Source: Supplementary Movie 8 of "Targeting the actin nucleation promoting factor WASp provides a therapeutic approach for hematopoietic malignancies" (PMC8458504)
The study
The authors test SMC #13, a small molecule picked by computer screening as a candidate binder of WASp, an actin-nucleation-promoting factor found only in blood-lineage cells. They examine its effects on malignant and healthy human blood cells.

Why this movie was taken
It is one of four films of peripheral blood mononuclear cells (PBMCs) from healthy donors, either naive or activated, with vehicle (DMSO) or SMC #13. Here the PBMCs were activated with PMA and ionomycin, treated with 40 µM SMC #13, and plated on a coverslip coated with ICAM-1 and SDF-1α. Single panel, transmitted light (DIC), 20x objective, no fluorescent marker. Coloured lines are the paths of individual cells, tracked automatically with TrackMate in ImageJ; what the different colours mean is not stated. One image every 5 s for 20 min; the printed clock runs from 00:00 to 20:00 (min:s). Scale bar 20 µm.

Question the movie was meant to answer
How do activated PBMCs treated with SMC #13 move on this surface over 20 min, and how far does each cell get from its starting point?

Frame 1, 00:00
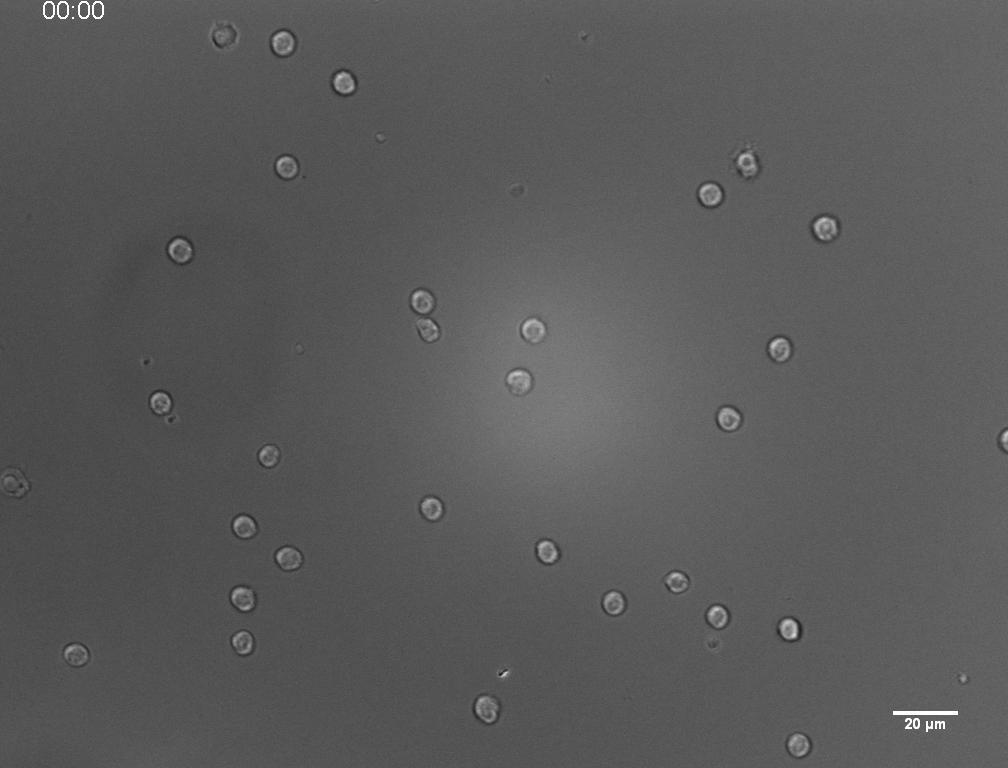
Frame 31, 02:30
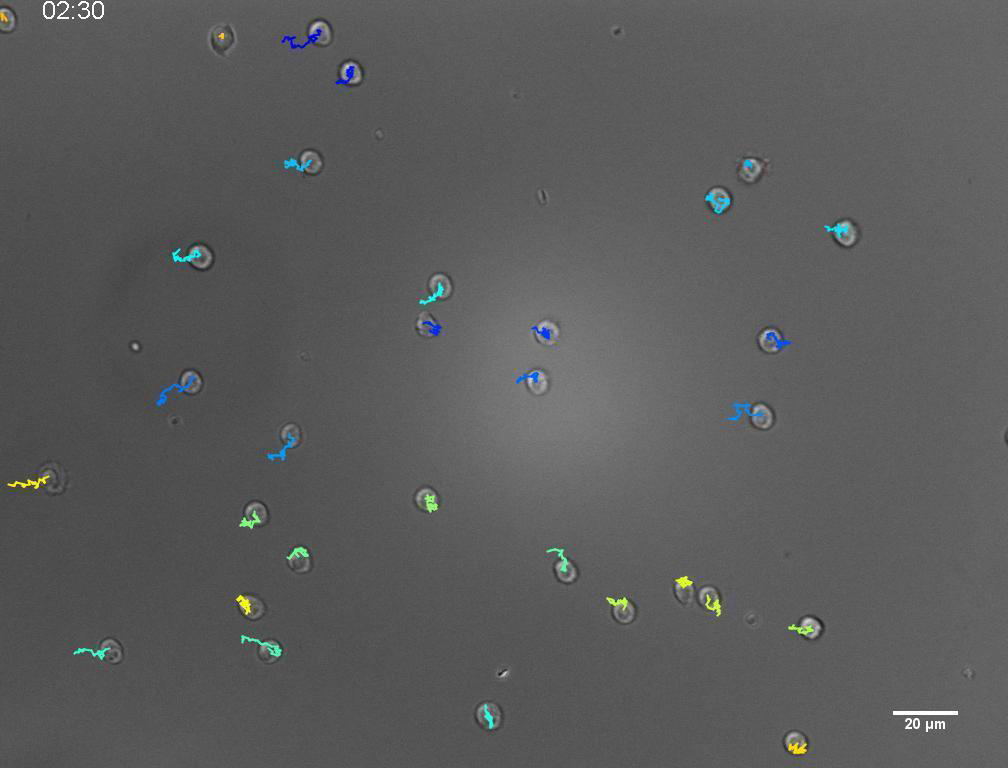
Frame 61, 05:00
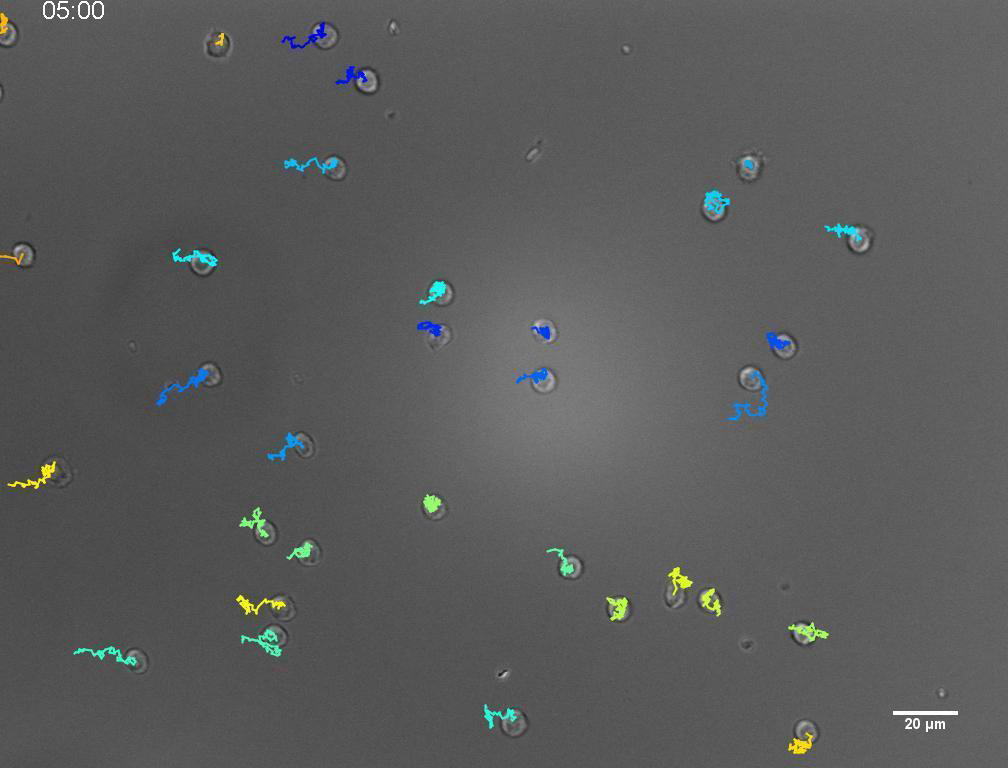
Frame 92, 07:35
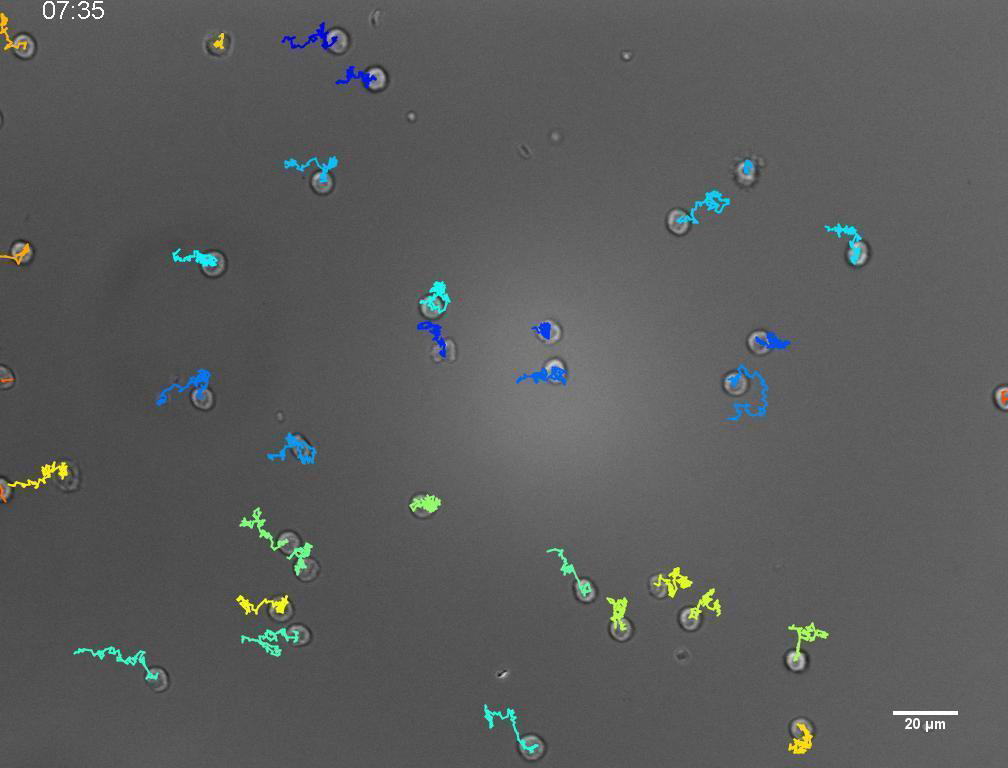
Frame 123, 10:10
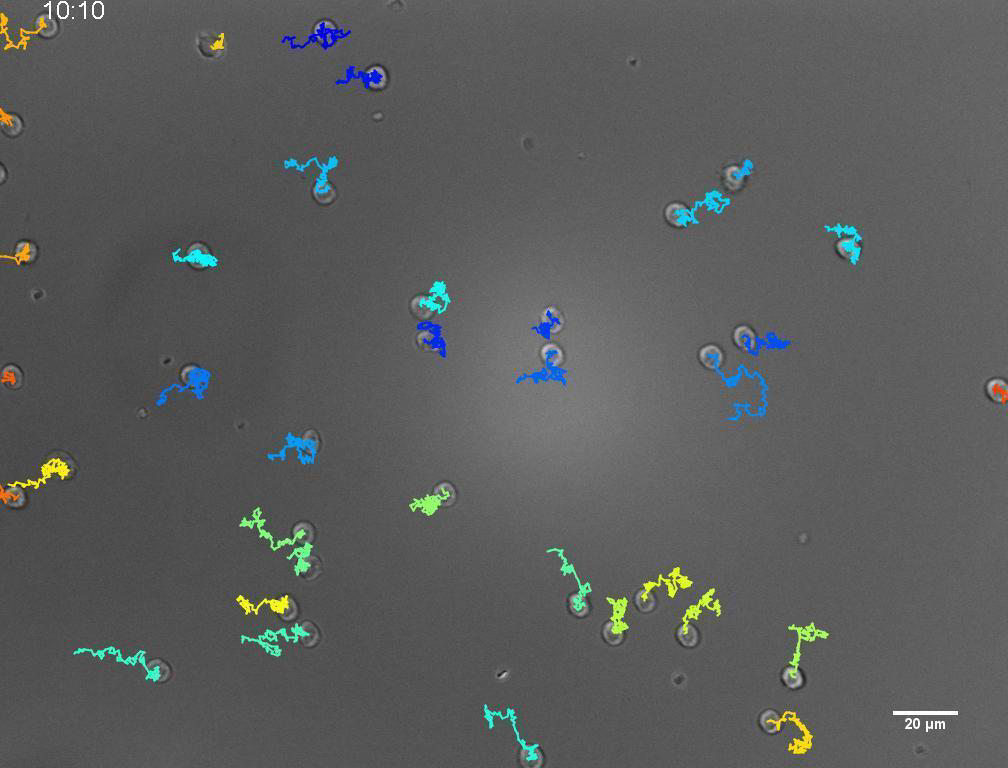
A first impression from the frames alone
Activated cells never grip an ICAM-1/SDF-1α coat: the film may measure passive transport, not crawling. Seen: nearly all cells stay round, without a lasting front or uropod, and local and travelling cells jitter alike. Known: PMA/ionomycin and SDF-1α promote LFA-1 adhesion to ICAM-1, and some PBMCs (monocytes) normally adhere and spread, so almost no spreading in about 30 cells is unexpected. The notes measured jitter close to that of a free 8 µm sphere and report round, jittering cells in the DMSO film too. Inference: the failure may lie in the coat, activation or handling, so a difference in track length between films need not be a drug effect on motility.

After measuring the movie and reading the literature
Control cell tracks look carried, not crawled
In a film meant to show that a drug slows blood-cell crawling, 37 of 38 tracked cells jiggle like loose beads, and in the matching undrugged film the long tracks run the same way and at the same average speed as drifting debris.

What could not be tested comes first. There are no beads, fixed cells or contact images, one film per condition, and debris was measured in Movies 7 and 8 only. Passive motion is therefore the best reading, not a proof.

A lymphocyte crawling on ICAM-1 flattens, forms a front and tail, and keeps its heading (established knowledge). In Movie 8 few cells look so: one ruffled and one flat cell are clear exceptions. Of 38 tracks none shows the small jitter of a held cell, and 37 lie in one narrow band. Steps are not persistent and mean squared displacement grows nearly linearly, exponent 1.08. The same tracker does find held objects in other films, and one persistent mover in Movie 5 with step correlation 0.60.

Over 5-20 s, loose cells move alike with drug (0.0428 um2/s, 37 of 38 tracks), in activated DMSO (0.0429, 50 of 59) and in naive DMSO (0.0418, 45 of 54). This test removes each cell's own slow drift, so it cannot exclude slow steady crawling. Against equality, residual displacement at 300 s is larger in the controls, 108.0 and 99.4 against 60.8 um2, and Movie 6 gives 0.073 at its printed scale.

The large difference is shared drift. Movie 7 cells move together at about 4 um/min, coherence 0.83; Movie 8 drifts 0.45 um/min, with a weak field converging on the centre. Shared motion makes 83% of the 300 s value in Movie 7 and 13% in Movie 8. In Movie 7, 59 speck tracks drift on average as the cells do, while fixed features stay put. Fluid carrying loose objects explains this most simply (inference). Moving cells in Movies 1, 3, 5 and 6 also share a direction, but their cause was not tested, and in Movie 3 60 of 99 tracks are nearly immobile.

The paper plots one-way bundles in Figs 3c,d, 4c and 6d and treats displacement as migration; I found no drift correction in the passages read. I cannot say drift explains the pooled statistics. Its other evidence, such as WASp loss and proliferation, is untouched.

The observation holds for nearly all cells, not 'never'. Passive transport is supported for Movies 7 and 8; failure of coat, activation or handling is untested, and held cells elsewhere argue against a wholly inert surface. Drift as an artefact is known (PMC4334969); only this instance is new. Beads and fixed cells in the same dish, with contact imaging and swapped wells, would decide it.

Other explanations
1. Active crawling that SMC #13 inhibits. For: longer DMSO tracks; residual 300 s MSD 1.8 times higher in Movie 7 than Movie 8, exponent 1.33; slow steady crawling is not excluded by the short-time fit. Against: shared direction, specks moving alike, round cells. 0.1 as main cause; a minor share in Movie 7 remains open.
2. Active cells aligned by flow (T cells on ICAM-1 can go upstream, PMC6527389). Against: specks go the same way at about the same mean speed; no lasting polarity. 0.02.
3. Stage drift. Against: fixed features at 0.00-0.04 um/min. Rejected.
4. Tracking error or repeated frames. Against: repeats dropped; a held object gives 0.06 um per step in the same pipeline. Rejected as main cause.
5. SMC #13 loosens cells by lowering active LFA-1. For: paper reports this in T-ALL and tumour cells. Against: DMSO cells in Movie 7 are as loose (50 of 59). 0.03.
6. Total coat failure. Against: Movie 3 has 60 of 99 nearly immobile tracks, Movie 6 at least 8 of 67. Weak or uneven coating stays open.
7. Dead or damaged cells: not testable here; they would also be passive.
8. Settling down a tilted glass: would move dense cells faster than small specks; similar mean speeds speak against, not excluded.

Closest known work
PMC4334969 (opened by keyword) is the nearest: in lymph-node imaging, drift from fluid flow and sample movement can inflate motility or suggest false directed migration, and passive particles can measure and correct it. Same artefact and remedy; differs in being in vivo and not a drug assay. What is left as new is only the instance: this published assay's films. Not opened, search summary only: PMC6527389 (T cells on ICAM-1 crawl upstream under flow; here specks and cells go the same way); PMC2845813 (SDF-1-driven T-cell speed about 13 um/min, so active motility is expected in a related assay); PMC3153890 (leading edge and uropod in LFA-1-dependent T-cell motility); PMC4604493 (WASp in SDF-1 chemotaxis). Three searches; none returned a critique of PMC8458504.

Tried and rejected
Plain template matching broke up under the coloured tracks (longest 149 frames); masked correlation fixed it. A check returned nothing. Low-threshold speck detection picked up many stationary weak features, so a jitter and contrast cut, blind to direction, was used; that call ended before Movie 5, so Movie 5 specks are unmeasured. Movie 6 at its printed scale gives 0.073 um2/s (CI 0.063-0.084, 35 of 67 tracks), which is AGAINST one common value. Its bar (57 px on a 1200 px picture, against 65 px on 1008) may be wrong; if the field is the same, rescaling gives about 0.040, but this is an untested inference. Movies 1 and 3 have a 65 px bar on 672 px pictures, making cells about 4 um wide, so only directions are used from them and their 'below 1 um/min' cut is in printed units. I dropped the earlier claims that drug and activation leave no mark on random motion and that the concern is shown for CLL, NHL and tumour-cell plots. The source text was read in the same batch as the first fits, before the drift analysis was finished.

